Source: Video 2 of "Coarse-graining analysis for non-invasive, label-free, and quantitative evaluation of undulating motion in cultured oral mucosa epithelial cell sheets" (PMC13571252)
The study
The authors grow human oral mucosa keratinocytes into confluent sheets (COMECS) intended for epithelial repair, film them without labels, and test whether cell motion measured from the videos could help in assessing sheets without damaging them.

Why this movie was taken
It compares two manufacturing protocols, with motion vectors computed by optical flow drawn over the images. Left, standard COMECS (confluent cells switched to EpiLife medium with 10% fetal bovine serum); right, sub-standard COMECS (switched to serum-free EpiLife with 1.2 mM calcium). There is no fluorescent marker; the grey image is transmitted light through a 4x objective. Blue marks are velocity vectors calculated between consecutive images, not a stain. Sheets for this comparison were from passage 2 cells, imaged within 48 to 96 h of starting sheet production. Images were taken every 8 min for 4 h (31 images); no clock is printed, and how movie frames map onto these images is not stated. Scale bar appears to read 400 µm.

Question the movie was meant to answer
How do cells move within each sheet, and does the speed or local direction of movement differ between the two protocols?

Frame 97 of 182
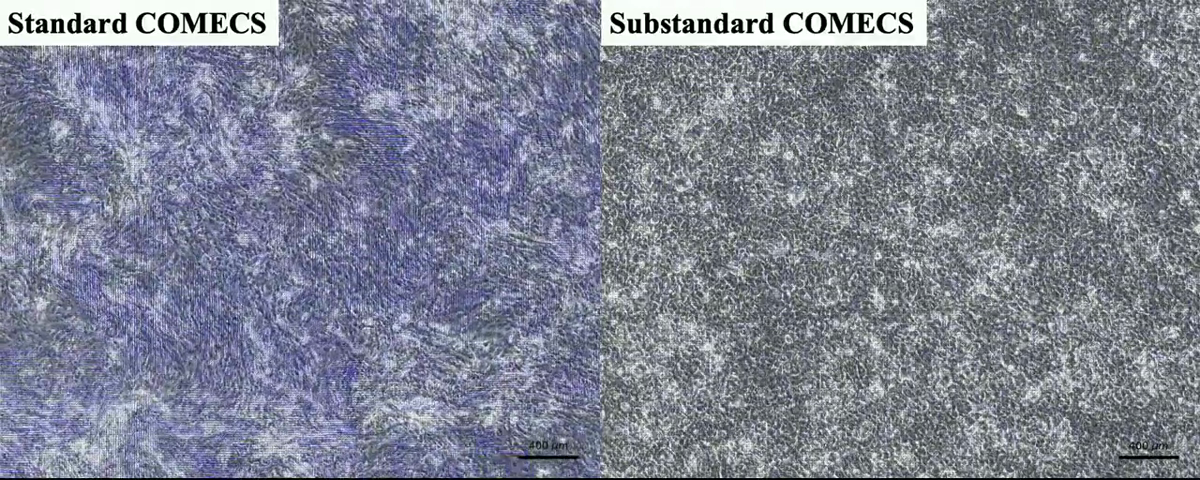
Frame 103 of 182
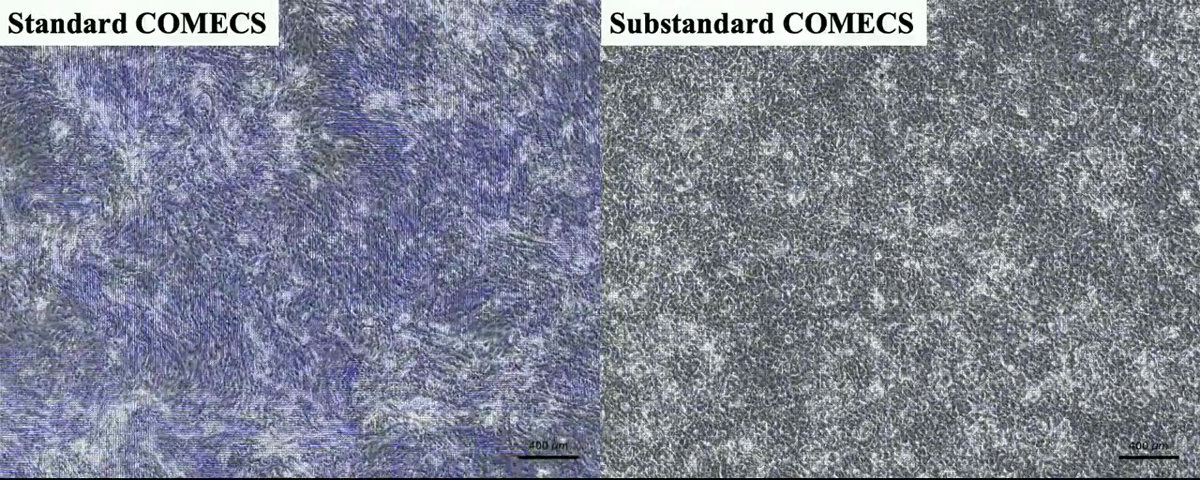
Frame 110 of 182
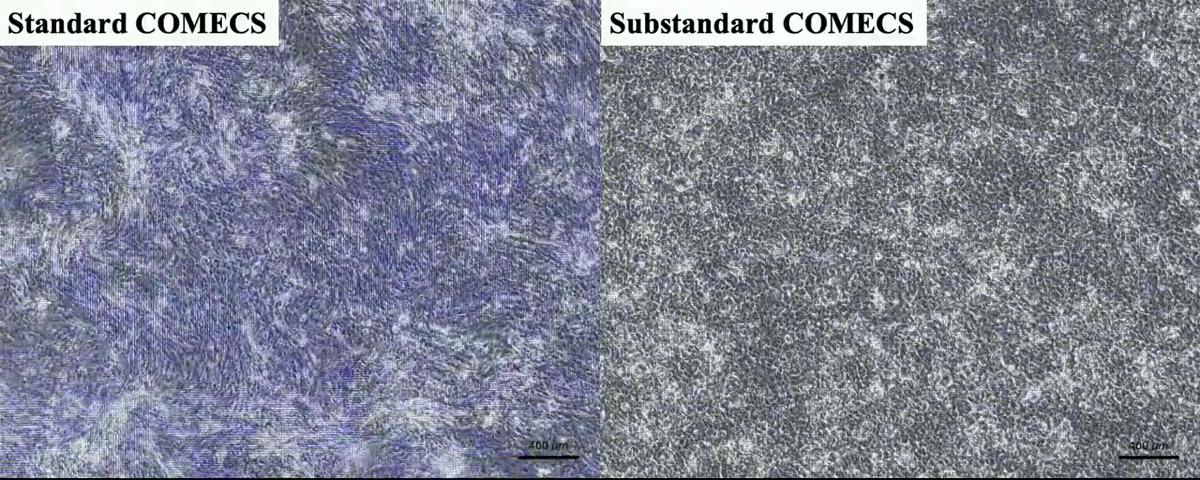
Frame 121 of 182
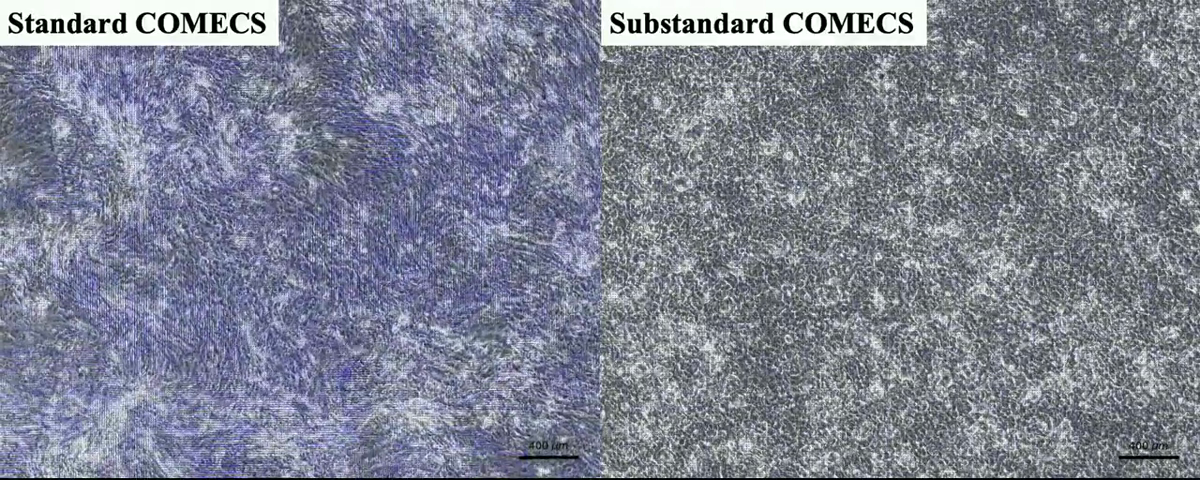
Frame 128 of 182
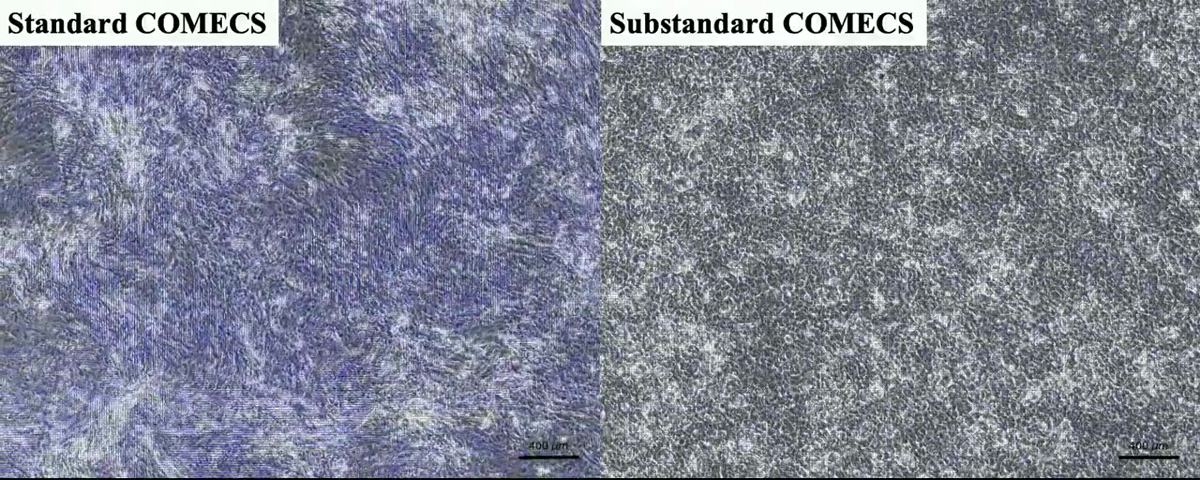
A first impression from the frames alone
Cells may elongate along the local stretch axis rather than along their direction of travel. Seen: below the upper bright patch, where crosswise streams approach each other, a field of up-and-down, slightly wavy stripes develops at roughly right angles to the axis of collision. In the dark patch, where cells fan apart, the texture becomes elongated and finely aligned. The notes found only a weak match between cell orientation and flow direction. Inference: orientation may report the strain-rate axis (squeezed one way, stretched the other) rather than velocity, which would explain both the aligned look and the weak match. Passive deformation of junction-coupled cells could do this without cells steering by their shape. Up-and-down vectors drawn over the same area may exaggerate the stripes.

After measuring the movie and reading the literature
Cell stripes partly record past stretching
In the one moving sheet of mouth-lining cells that could be tested, the grain of the image changes in step with how each patch has been stretched over the past hour or two, while its match with the direction of travel is weaker at long times but not absent.

What could not be tested comes first. Only one moving field exists in the files, its cells are about three pixels wide, and nothing was perturbed. 'Cell elongation', junction coupling and passivity are therefore inferences.

The claim was that cells line up with local stretch and not with travel. Video 1 is the same field without drawn vectors, so this could be measured. Optical flow fitted well (image correlation 0.74 before warping, 0.96 after) and recovered an imposed flow at r 0.997.

One of the two named patches supports the claim. The stripes are real, lie at 69-75 degrees, and follow the accumulated extension axis (68-78 degrees); stretch beats travel in 3 of 4 windows, and loses the last. The dark fan does not support it. It mainly spreads, and its core follows lab-frame travel in 4 of 4 windows, though that fit disappears once mean motion is removed.

Across the field the strongest result concerns change. Over 2 h, texture change tracks stretch in 54 of 54 blocks, with r 0.615 and slope 0.63. Strain leads texture by about 64-96 min. Flow bias did not create this.

The static comparison is weaker. Instantaneous strain and velocity tie. At half an hour stretch beats lab travel in 21-26 of 40 blocks, near chance; at 2 h in 27 and 29, at 3.9 h in 33. Travel agreement stays above its own shift null throughout, 0.12-0.19 in excess. So 'stretch, not travel' holds only for long accumulation, and travel may contribute.

A material account fits best. Patches are carried, rotated and stretched and keep much of that shape for about 2 h. Image warping predicts later texture at r 0.73-0.82, but real texture responds at only 55-70% of a pure warp. Rearrangement, active rounding or noise could fill the gap. Part of the agreement is geometry, because texture on a deforming sheet must turn toward the stretch axis. A small later shortening along the long axis suggests recoil or contractility, but reversal of strain could mimic it.

The source paper reports speed and directional synchrony, not orientation against strain, in its text and Figs S1, S2, S3 and S5; main figure images were unavailable. Shear stored as cell elongation is known in fly wing and MDCK colonies, and modelled in monolayers. This is one new instance of a known kind.

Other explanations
1. Drawn vectors create the stripes: about 2%. Stripes are in raw Video 1; the whole analysis used raw images.
2. Optical flow biased by texture: about 3%. Imposed texture-independent flow with matched noise gave agreement -0.011 estimated vs -0.006 true, strain recovery r 0.94; the result survives a doubled flow window (0.31-0.50).
3. Cells elongate along travel: about 10% as the main cause; likely some contribution, since lab-frame agreement exceeds its null in every window and the fan core fits it. Weakened because the fan fit vanishes after removing mean motion (0.67 px/still), which may be stage drift or true flow; not separable.
4. Cell activity along the long axis drives strain: 25% as a secondary effect. Extensile activity predicts positive correlation before strain; observed is negative (-0.23 at 96 min). With strain history controlled, -0.125 [-0.168, -0.065] remains: contraction, recoil or incomplete history. Not tested by perturbation.
5. Pixel grid or compression: the axis-aligned component (0.58) exceeds the diagonal one (0.30), so the size may be inflated; it does not predict the lag.

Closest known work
Nearest: PMC4574473 (opened), fly pupal wing. Same: tissue shear = corotational change of cell elongation + rearrangements, relaxing over hours. Differs: in vivo, segmented cells.
PMC7850623 (opened), MDCK/MCF10A colonies. Same: cultured epithelium, shear mostly stored as cell elongation after 2 h. Differs: free colonies, colony averages.
PMC11459176 (opened): simulation in which shear of correlated flow aligns cells locally.
PMC6131553, PMC9371707 (opened): serum-triggered motion in confluent keratinocytes; passages seen contain no orientation-strain test.
PMC7075903 (opened): monolayer flow model; cites migration along principal stress.
Left as new: the same balance, read from unlabelled texture, in one confluent oral keratinocyte sheet, with a lag of about 64-96 min.

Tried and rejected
Single-frame strain vs velocity: tie (0.07 vs 0.09). Half-hour stretch vs travel: near chance by block (21, 26, 22 of 40). Fan patch as support: rejected. Substandard panel: stretch 0.02-0.03, q:E 0.03-0.07, dq:E 0.10-0.16; too little strain to be a clean negative. Video 3: underpowered. Active contraction from negative pre-strain correlation: not separable from strain reversal (autocorrelation -0.22 at 160 min). My first report said travel agreement falls to about zero; in raw value yes, but it stays above its shift null, so that is corrected.

